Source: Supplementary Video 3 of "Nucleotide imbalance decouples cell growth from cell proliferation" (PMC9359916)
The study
The authors add single nucleobases or nucleosides to the medium of cultured human cells, which can salvage them to make nucleotides, and test what this does to nucleotide pools, cell growth and the cell cycle.

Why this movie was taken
It is one of three example movies of A549 cells (a human lung cancer line) expressing mVenus-Gem1, a truncated geminin fused to a fluorescent protein. Nuclei are fluorescent (green) from the G1/S transition until mitosis and not in G1. The cells shown were treated with 200 µM guanine and were in S/G2 when it was added. Single panel: green fluorescence over a transmitted-light image, taken on an IncuCyte with a 10× objective. One image every 45 min, starting at guanine addition. The printed clock (days, hours, minutes) runs from 2d 3h to 5d 3h, so it does not start at zero; its zero point is not stated. No scale bar.

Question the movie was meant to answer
When excess guanine is added to cells already in S/G2, what happens to their cell-cycle state and fate over the following days?

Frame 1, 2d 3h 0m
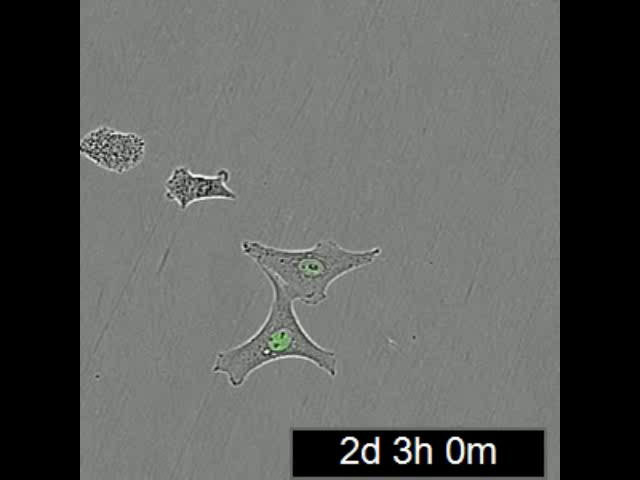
Two A549 cells are in S or G2 as guanine arrives: both are flat, spread into pointed protrusions and touching, and mVenus-Gem1 fills their nuclei except for dark spots that are probably nucleoli. The reporter follows the ubiquitin ligase APC/C, which destroys geminin from late mitosis through G1. When APC/C-Cdh1 switches off near the G1/S transition, the reporter accumulates until the next division. The upper nucleus is about a third as bright as the lower, perhaps because that cell entered S phase more recently or simply expresses less reporter; the signal alone cannot separate S from G2.

Normally such cells balance purines by synthesis and salvage. From other work, HPRT joins guanine to PRPP to make GMP, which feeds GTP and dGTP. Salvage consumes PRPP and its nucleotide products inhibit the first enzyme of de novo purine synthesis [PMC12853130], so adenine nucleotides may fall as guanine nucleotides rise. The test is whether cells already committed to replication can finish it and divide, which would appear as rounding, two daughters and reporter loss.

Two neighbours lack detectable reporter. One is densely granular with no clear nucleus, the other small and contracted with knobbly edges. In the paper's untreated movie similar thick, granular, poorly spread cells survive and later spread, so this texture does not mean they are dying. They could be in G1 or express too little reporter to see.

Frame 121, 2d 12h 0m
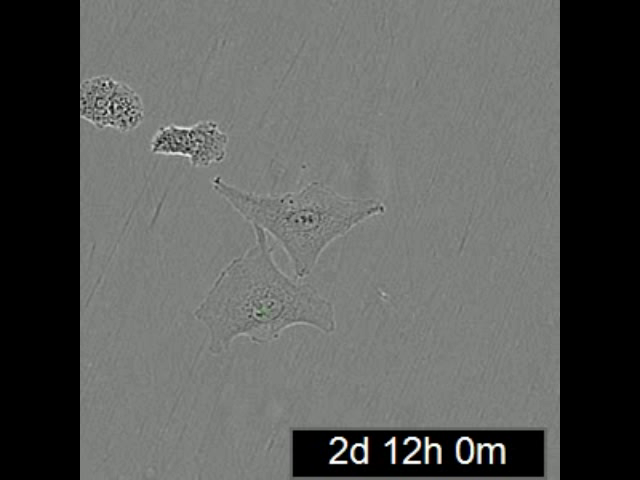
Both reporter-positive cells stay in interphase for the first nine hours of guanine: neither rounds up nor divides, and each keeps a single nucleus. mVenus-Gem1 remains in both nuclei until at least 8h 15m. The dimmer upper nucleus roughly doubles its signal over the first 4 to 5 h and then levels off, and the lower one also brightens, as expected if APC/C-Cdh1 stays off and reporter accumulates. At 9h the lower signal drops about fivefold and the upper one disappears, but the background haze vanishes with them and both nuclei stay intact, so an imaging dropout is more likely than two cells destroying geminin together without mitosis; later frames must decide.

The lower cell meanwhile widens from a three-pointed shape into a broad sheet of about twice the area with fainter edges, so it is probably thinning as its lamellae spread; area alone cannot show growth in mass. Nine hours without division is compatible with ordinary S/G2, so a guanine-induced delay is not yet demonstrated.

The smaller granular neighbour draws in to a smooth oval within 45 min, then slowly re-extends ragged edges and becomes two-lobed by about 8h, as does the granular mass beside it. Each may be two cells pressed together rather than one.

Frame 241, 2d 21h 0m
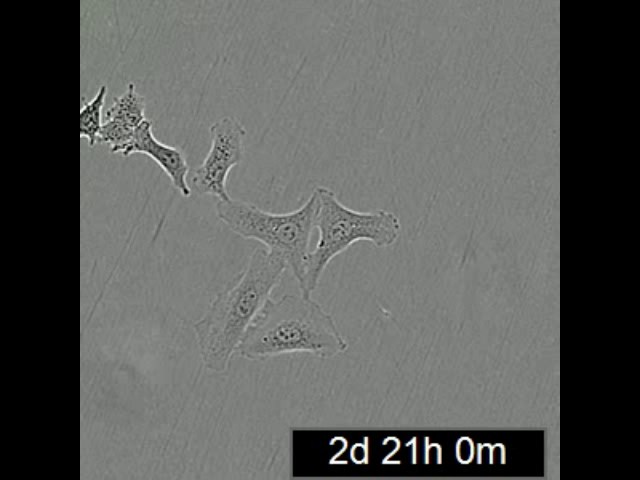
Both S/G2 cells go through mitosis and cytokinesis in guanine, so they retained enough nucleotides to finish the cycle. Still flat at 10h 30m, by 11h 15m the upper cell has thickened around a sharp metaphase plate while its two arms stay attached, and the lower one, slightly ahead, has already split into two rounded bodies. By 12h each has become a pair of narrow daughters, with thin strands joining the lower pair. The whole sequence takes at most 90 min, a normal pace, so spindle assembly and cytokinesis work. Such close timing suggests the two mothers may be sisters.

The daughters then spread, showing single nuclei with nucleoli and no mVenus-Gem1, consistent with G1 and active APC/C-Cdh1. The signal had vanished before either cell entered mitosis, whereas geminin normally falls from anaphase, so an imaging dropout probably hid the true timing of its loss; the haze returns only from about 15h.

The small neighbour's two lobes pull apart into two cells joined by a thread, slowly and without a visible plate, so they were probably two cells already. One cell in the granular mass does divide: it rounds up at 15h and is two round bodies by 15h 45m, yet no reporter is seen in it. Lack of signal in these neighbours therefore does not prove G1.

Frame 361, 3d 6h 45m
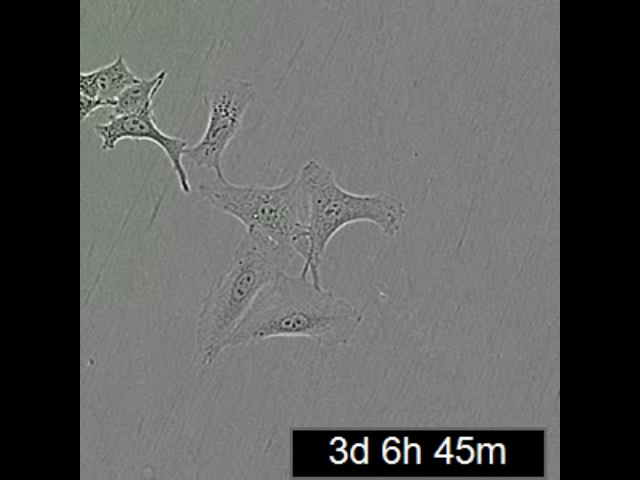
The upper left daughter may be starting S phase. Its nucleus alone gains a very faint mVenus-Gem1 signal from about 26h 15m of guanine, some 15 h after its birth, and this strengthens by 27h 45m, as expected if APC/C-Cdh1 is switching off. The background haze also rises slowly, but the cytoplasm around that nucleus stays dark, so the signal is probably real, though close to the detection limit.

The other three daughters show no detectable reporter about 16 h after birth. The simplest reading is continuing G1. In the paper's untreated movie, four newborn cells went about 14 to 26 h before reporter appeared, so nothing here shows a G1 delay or arrest. Weak detection could still hide an earlier entry.

The daughters remain healthy in form: single nuclei keep distinct nucleoli, and none blebs or detaches. They still remodel actin and adhesions: the gap between the upper daughters closes, the lower right daughter extends its thin lamella, and thin processes cross between the pairs at the end. Guanine therefore has not stopped protrusion. The granular neighbours flatten further and show clearer nuclei.

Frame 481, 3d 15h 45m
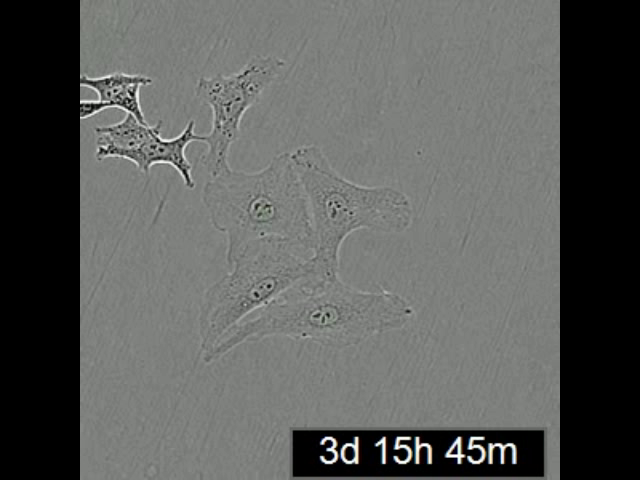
Two daughters, one from each pair, have probably entered S phase. mVenus-Gem1 in the upper left nucleus keeps rising to 29h 15m of guanine, when the lower right nucleus also becomes faintly positive. Both signals nearly disappear after that, but the haze over the field drops away in the same interval, so a change in background is more likely than geminin destruction. Reporter returns in the same two nuclei at 36h to 36h 45m, which favours continuous weak expression near the detection limit over repeated entry and exit. Entry thus began about 15 h after birth in the upper left daughter and no later than about 18 to 25 h in the lower right one, within the 14 to 26 h seen in the paper's untreated movie.

Their sisters remain without clear reporter about 25 h after birth, so they are either in a longer G1 or expressing too little to see. A G1 delay is not established.

None of the four divides or dies. The upper left and lower right daughters spread into broader, thinner sheets, while the upper right daughter briefly retracts its side lamella at about 34 h and re-extends it. Adhesion and actin remodelling therefore continue; the spreading could accompany growth, but area cannot show mass.

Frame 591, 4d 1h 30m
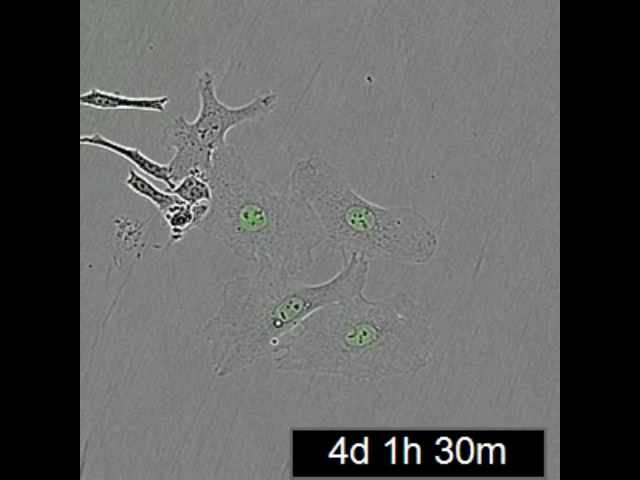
All four daughters have now probably left G1, so excess guanine has not blocked S-phase entry. mVenus-Gem1 strengthens in the two early nuclei, then appears faintly in their sisters at 40h 30m to 41h 15m of guanine and clearly by about 43 h, some 29 to 31 h after birth. Untreated cells in the companion movie took about 14 to 26 h, so the early pair is in range and the later pair only slightly beyond it; any G1 delay is modest, and weak detection may account for it.

None divides by 46h 30m. The earlier pair has been clearly positive for about 10 h and faintly positive for 17 to 20 h. Untreated cells in the companion movie went from reporter appearance to mitosis in about 7 to 11 h, so S/G2 already looks prolonged in these two. Reporter presence does not prove that DNA synthesis is progressing; low adenine nucleotides could slow replication itself. All four stay flat and attached, with intact nuclei and nucleoli.

Among the reporter-negative neighbours, one spread cell contracts into a blebbed cluster between 38h 15m and 39h, then becomes a dense mass with debris. It is probably apoptotic; whether guanine caused this is unclear.

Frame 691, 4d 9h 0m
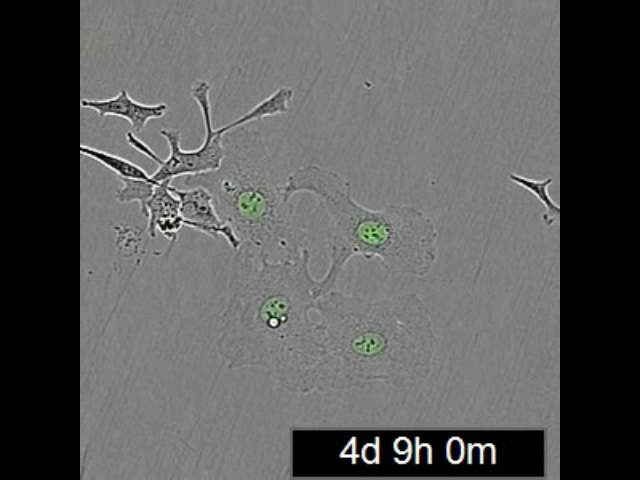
All four daughters remain in S/G2 at 54 h of guanine, and none has divided about 42 h after birth. Each keeps mVenus-Gem1 in a single intact nucleus, so APC/C-Cdh1 is still off. The first pair has been clearly positive for over 17 h, and for about 25 to 28 h counting the earliest faint signal; the later pair has been positive for about 13 h. Untreated cells in the companion movie reached mitosis 7 to 11 h after reporter appeared, so S/G2 is strongly prolonged in the first pair and beginning to overrun in the second. A purine imbalance could stall replication forks for lack of dATP; in other work, depleted nucleotide pools cause replication stress and cell-cycle arrest [PMC10707325], and ATR can then restrain mitosis. A G2 delay would look the same here.

The cells stay adherent and active: the lower left daughter spreads from an elongated shape into a broad sheet, and its nucleus rounds as tension probably relaxes. Bright droplets beside that nucleus enlarge, perhaps as vacuoles.

Reporter-negative neighbours keep moving, and another crawls in. The dense remnant now sits on or in a spread, motile cell, so it may be engulfed debris; my apoptosis reading is less certain.

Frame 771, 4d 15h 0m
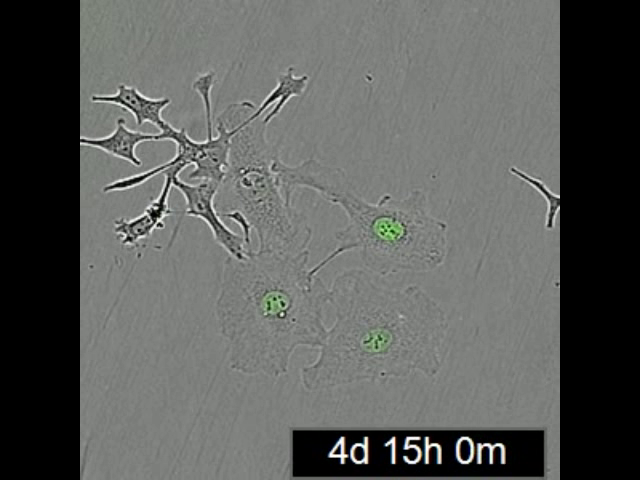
The upper left daughter leaves the geminin-positive state without dividing. Its mVenus-Gem1, full at 54h 45m of guanine, is down by a third at 55h 30m, fades through 57h and is essentially gone from 57h 45m, while the other three nuclei stay positive, so this is not an imaging dropout. The cell stays flat with one intact nucleus in every image as the signal fades, then elongates. Untreated cells in the companion movie instead carry reporter into a rounded mitotic cell before losing it, so a failed mitosis missed between images is unlikely. Premature APC/C-Cdh1 activation in G2 probably destroyed the reporter. In other work, replication stress makes p53-proficient cells bypass mitosis this way through p21 and APC/C-Cdh1, with gradual loss of this same reporter [PMC7619399], and A549 cells have wild-type p53 [PMC6835885]. The cell may therefore carry replicated DNA in a G1-like state. Lost reporter expression remains possible, and replication may be incomplete.

The upper right daughter's reporter strengthens, but none of the positive cells divides. The lower right daughter has been clearly marked for over 23 h, strengthening the case for delayed S/G2. The lower pair's contact opens and partly reseals, and the droplet beside the lower left nucleus shrinks.

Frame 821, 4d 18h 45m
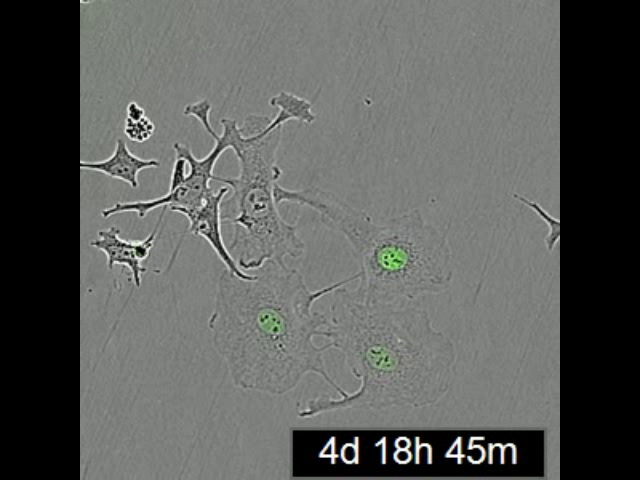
Three daughters remain in S/G2 without dividing at 63h 45m of guanine. The lower right one has been clearly mVenus-Gem1-positive for about 27 h and the later pair for about 21 h, so the delay now looks shared. Replication short of dATP, or checkpoint signalling holding cells in G2, would both keep APC/C-Cdh1 off and mitosis blocked; the reporter cannot tell them apart. The upper left daughter stays reporter-negative, flat and undivided, with one visible nucleus, about 6 h after its signal vanished. That favours a lasting exit from S/G2 over an imaging lapse.

Arrest has not stopped motility. The lower right daughter gradually pulls in the lamella facing its sister, leaving a thick tail and a thin strand between them, probably through actomyosin contraction as adhesions release.

One reporter-negative neighbour, spread and spindly until 63 h, collapses into a blebbed cluster within 45 min, probably by apoptosis. Whether guanine caused this cannot be judged, and none of the four daughters dies.

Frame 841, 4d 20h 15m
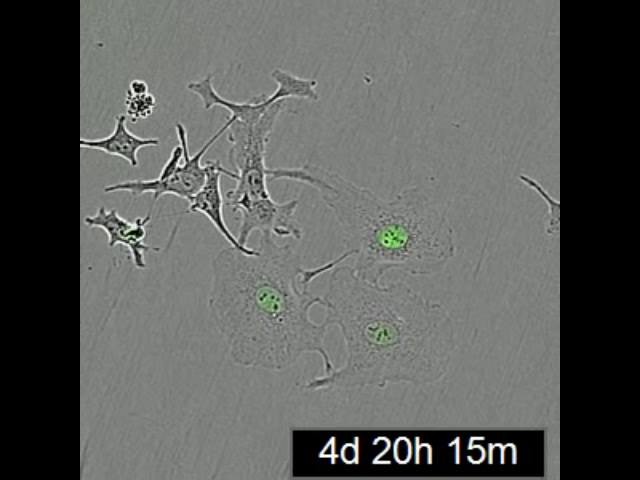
Three daughters are still in S/G2 at 65h 15m of guanine, keeping mVenus-Gem1 in intact nuclei without rounding. The lower right one has been clearly positive for about 28 h, but its signal is slipping: it has lost about a fifth since 63h 45m while the other two nuclei stay nearly constant. That may be the start of reporter destruction, as in the upper left daughter, but the drop is still small.

The reporter-negative upper left daughter changes most in shape. It draws in its sides and its lower ruffling lamella breaks into separate lobes, leaving a narrow column whose single nucleus is squeezed into a longer oval. This is probably actomyosin contraction with adhesion release. It stays attached and spread lengthwise, so this is neither mitotic rounding nor apoptosis, and its exit from S/G2 still holds.

The lower right daughter's tail shortens. The collapsed neighbour remains a cluster of round fragments, supporting apoptosis. The dense body in the other spread neighbour fluoresces; its compact, irregular shape suggests autofluorescent debris rather than a nucleus entering S phase.

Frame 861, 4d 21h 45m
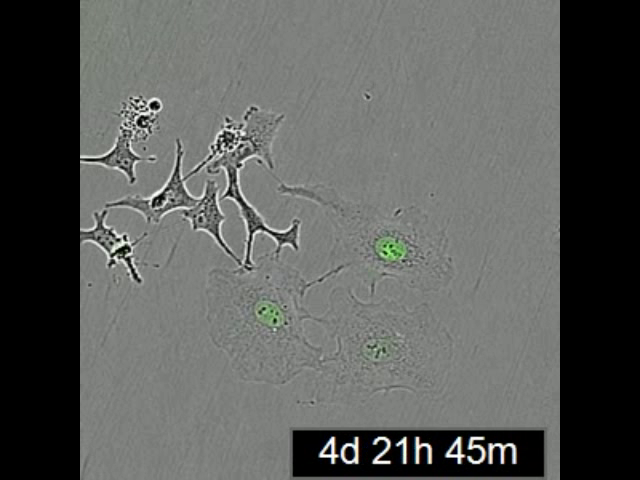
The lower right daughter is probably leaving S/G2 without mitosis. At 66h 45m of guanine, after about 30 h clearly positive, its mVenus-Gem1 has fallen by about 40% since 65h 15m, while the other two positive nuclei change by less than a tenth. Early APC/C-Cdh1 activity could explain this, as suggested for the upper left daughter. The cell is still flat with one visible nucleus, and its trailing tail has detached, leaving only small remnants on the substrate.

The reporter-negative upper left daughter keeps contracting: its nucleus moves toward its upper end and its lower half narrows to a stalk, consistent with actomyosin pulling as adhesions release. By 66h 45m a blebbed cluster appears beside that nucleus and the spindly arms there are gone. Those arms had extended from the spindly neighbour and were still tethered to it by a thin strand, and that neighbour's body remains spread at the other end. The cluster may therefore be its collapsed arms, or a separate dying cell lying over the daughter; the daughter's nucleus and lamella still seem intact, but the overlap leaves ownership uncertain. Fragments of the earlier collapsed neighbour are dispersing.

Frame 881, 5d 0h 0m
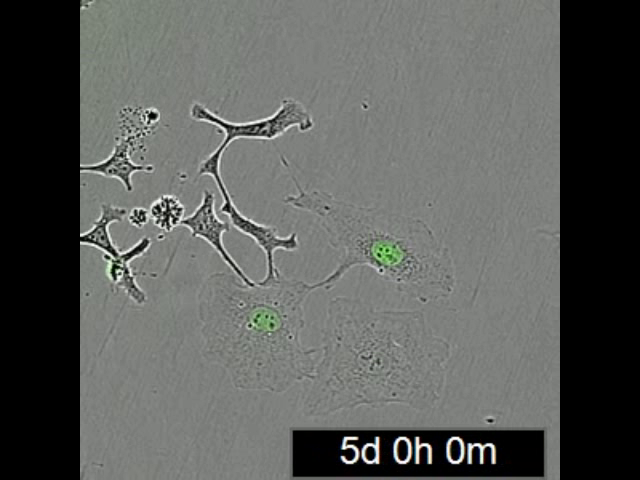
The lower right daughter completes its exit from S/G2 without dividing. Its mVenus-Gem1 is faint at 67h 30m of guanine and essentially gone by 69h, while the cell stays broad and flat with a single nucleus. The other two nuclei stay positive, so this is not an imaging dropout. Its loss is gradual, over several hours; in other work this reporter is lost severalfold more slowly in mitotic bypass than in mitosis [PMC7619399]. With the upper left daughter's earlier exit, this makes premature APC/C-Cdh1 activation, probably through p53 and p21, more convincing: both early-entering daughters have now apparently skipped mitosis after long S/G2 delays. The later pair remains positive after about 26 h and could follow or still divide.

The spindly neighbour whose arms had lain over the upper left daughter collapses within 45 min into blebbed bodies that round up by 69h, probably by apoptosis.

The blebbed cluster over the upper left daughter is gone, while the spread cell there survives, so that cluster was not the daughter dying. The survivor now forms two bodies joined by a thin strand, possibly two overlapping cells, so this daughter's identity and my account of its contraction are less certain.

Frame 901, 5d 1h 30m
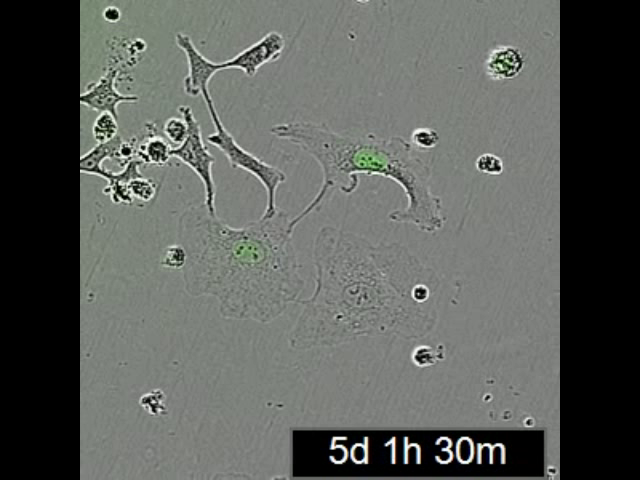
The later-entering pair is still held in S/G2 at 70h 30m of guanine, with mVenus-Gem1 in single nuclei after about 27 to 28 h and no division. Both signals look somewhat weaker at the end, but a simultaneous small drop alongside a changed background haze does not establish reporter destruction. The lower right daughter stays flat, undivided and reporter-negative, supporting a lasting exit without mitosis.

The upper right daughter remodels most: between 69h 45m and 70h 30m it draws its broad sheet into a thicker, curved body with a concave edge, and its nucleus flattens along that axis. Actomyosin contraction with partial adhesion release probably drives this; the cell remains attached, so it is not mitotic rounding.

Granular round bodies appear across the field within one 45 min interval, many where no cell had been. They are probably detached dead cells or fragments that drifted in and settled, so they show death elsewhere in the well, not sudden local apoptosis, and do not show that guanine caused it.

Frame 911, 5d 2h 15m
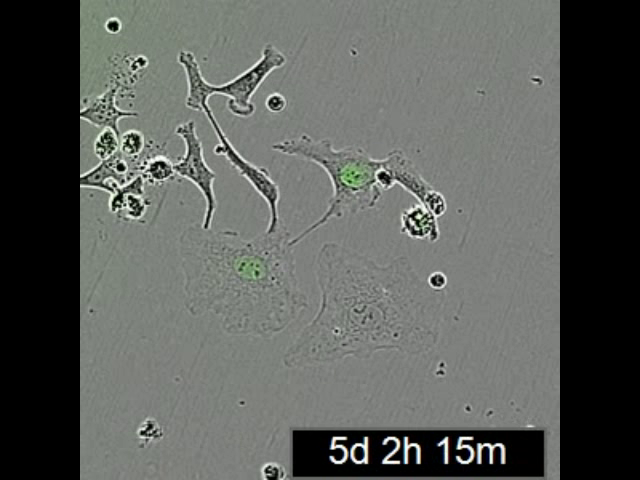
The later-entering pair is still held in S/G2 at 71h 15m of guanine: both nuclei keep mVenus-Gem1, now about 28 h after it became clear, and neither cell has divided. The slight weakening noted earlier has not become a loss, so there is still no sign that APC/C-Cdh1 has switched on in them as it probably did in their sisters. The lower right daughter remains flat, single-nucleated and reporter-negative.

The upper right daughter partly reverses its contraction. A thin lamella refills the concave edge beneath its nucleus, which becomes rounder, while its far side narrows into an arm. Renewed actin-driven protrusion and adhesion on one side, with contraction on the other, would explain this, so the arrested cell remains mechanically active.

The granular bodies have changed position across the field, some now lying against that arm, which supports loose dead cells rather than local deaths. Their fluorescence is probably autofluorescence or leftover reporter, not evidence of S/G2.

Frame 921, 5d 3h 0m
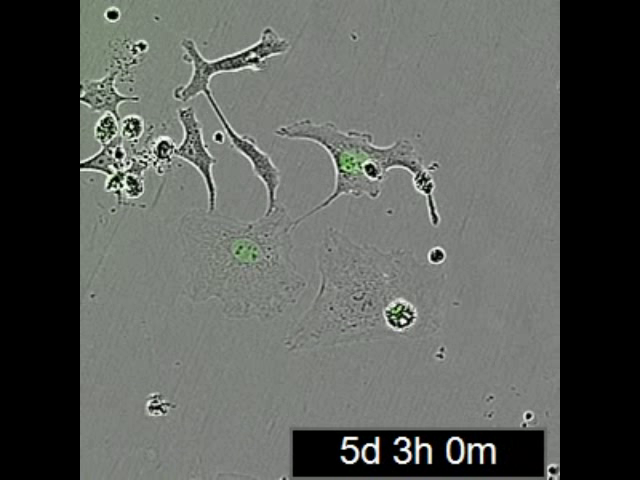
At 72h of guanine, the later-entering pair is still held in S/G2, about 60h after birth: both nuclei keep mVenus-Gem1, now about 29h after it became clear, and neither cell has divided. The lower right daughter stays flat and reporter-negative. A large granular body now lies over its sheet, beside its still visible nucleus, so this is probably a loose dead cell that landed there, perhaps the one that lay against the upper right daughter's arm. That arm has thinned to a stalk, consistent with further retraction, with a granular swelling where it narrows; this may be a dead cell stuck to it or its own cytoplasm bunching.

Across the movie, the two treated cells finished their cycle, but none of their four daughters visibly divided. Their S-phase entry was near the untreated range, but reporter then stayed on for about 30 h or more, against 7 to 11 h before mitosis in the paper's untreated movie. Prolonged S/G2 fits purine imbalance limiting replication. Exit without mitosis is best supported in the lower right daughter, and the upper left one lost reporter with one intact nucleus although its later identity is uncertain. Without a DNA-synthesis marker, the S-versus-G2 block remains an inference, and four cells from one field are few for assigning the cause to guanine.

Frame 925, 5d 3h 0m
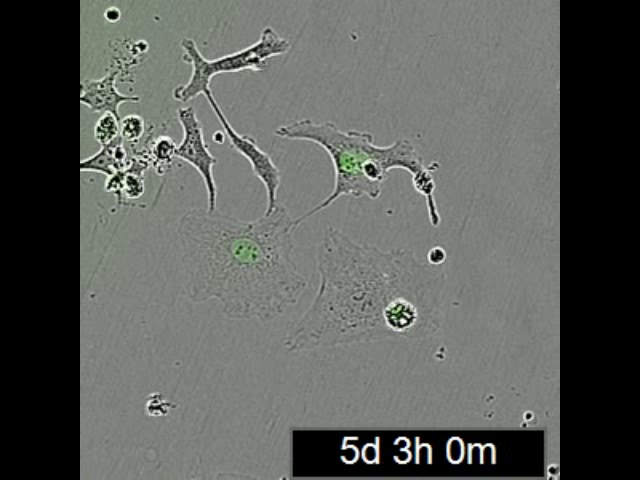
The cells do not visibly change here: the clock still reads 72h of guanine, so this is the same time point held on screen and no biological time has passed. The later-entering pair therefore ends the record with mVenus-Gem1 in intact, undivided nuclei, and the lower right daughter ends it flat and reporter-negative. This stillness says nothing about how stable those states are. Whether the two positive cells would later divide, leave S/G2 without mitosis as their sisters probably did, or die is beyond what the movie records.

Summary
A549 cells salvage guanine through HPRT into GMP and then GTP and dGTP. In other work salvage consumes PRPP and its products inhibit de novo purine synthesis [PMC12853130], so adenine nucleotides may fall. mVenus-Gem1 reports APC/C activity: it accumulates from G1/S and is normally destroyed at mitosis.

Two S/G2 cells received guanine at clock 2d 3h. Both were flat at 10h 30m of guanine, in metaphase or cytokinesis at 11h 15m, and daughter pairs by 12h. Reporter reappeared faintly in the upper left daughter from about 26h and the lower right from about 29h, faded with the background, and was clear in both by 36h 45m; their sisters followed at 40h 30m to 43h. None visibly divided afterwards.

The upper left daughter lost reporter between 54h 45m and 57h 45m. The lower right slipped from about 60h and was negative by 69h. Both stayed flat with one nucleus, which probably reflects premature APC/C-Cdh1 activation. The other two remained positive and undivided at 72h. Several reporter-negative neighbours collapsed, probably by apoptosis.

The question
Both treated cells finish their current cycle and divide at a normal pace; the trouble appears in their daughters. These enter S phase about 15 to 30h after birth, close to the 14 to 26h of four cells in the paper's untreated movie. They then stay reporter-positive for about 30h or more without dividing, against 7 to 11h before mitosis in six untreated cells. By 72h two are still held there and two have apparently exited without mitosis.

The movie answers mostly. It shows this family's fate clearly (2d 14h 15m for mitosis, 3d 15h 45m and 4d 1h 30m for re-entry, 4d 18h 45m, 5d 0h and 5d 3h for delay and exit). The untreated movie makes a guanine effect on S/G2 likely, but four related cells cannot prove cause, and the reporter cannot separate stalled replication from G2 arrest. Weak reporter and shifting background blur S-phase onset, and the upper left daughter's identity is uncertain after it lost reporter.

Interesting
First, reporter disappears gradually from flat, undivided cells. In other work replication stress makes p53-proficient cells bypass mitosis through p21 and APC/C-Cdh1, with slow loss of this reporter [PMC7619399]. In the paper's movie of cells given guanine in G1, a bright nucleus also fades without mitosis. I am fairly confident of the exit in both cells; the mechanism is a guess. Test with DNA content, p21 staining, a CDK2 sensor, and p21 or Cdh1 knockdown.

Second, one daughter per pair enters S phase hours before its sister, and both early entrants lose reporter first. Exit may depend on time spent in S/G2, or sisters may inherit unequal mass or damage. Untreated sisters also differ by a few hours, and two pairs are too few for confidence. Track many sister pairs, treated and untreated, with PCNA and mass measurements.

Third, delayed daughters spread into sheets two to three times as wide in area as a mother at guanine addition, though only modestly wider than that mother just before dividing. Growth may continue while replication stalls, or they may simply flatten. Measure mass by quantitative phase imaging, and test whether added adenine restores division and normal size.

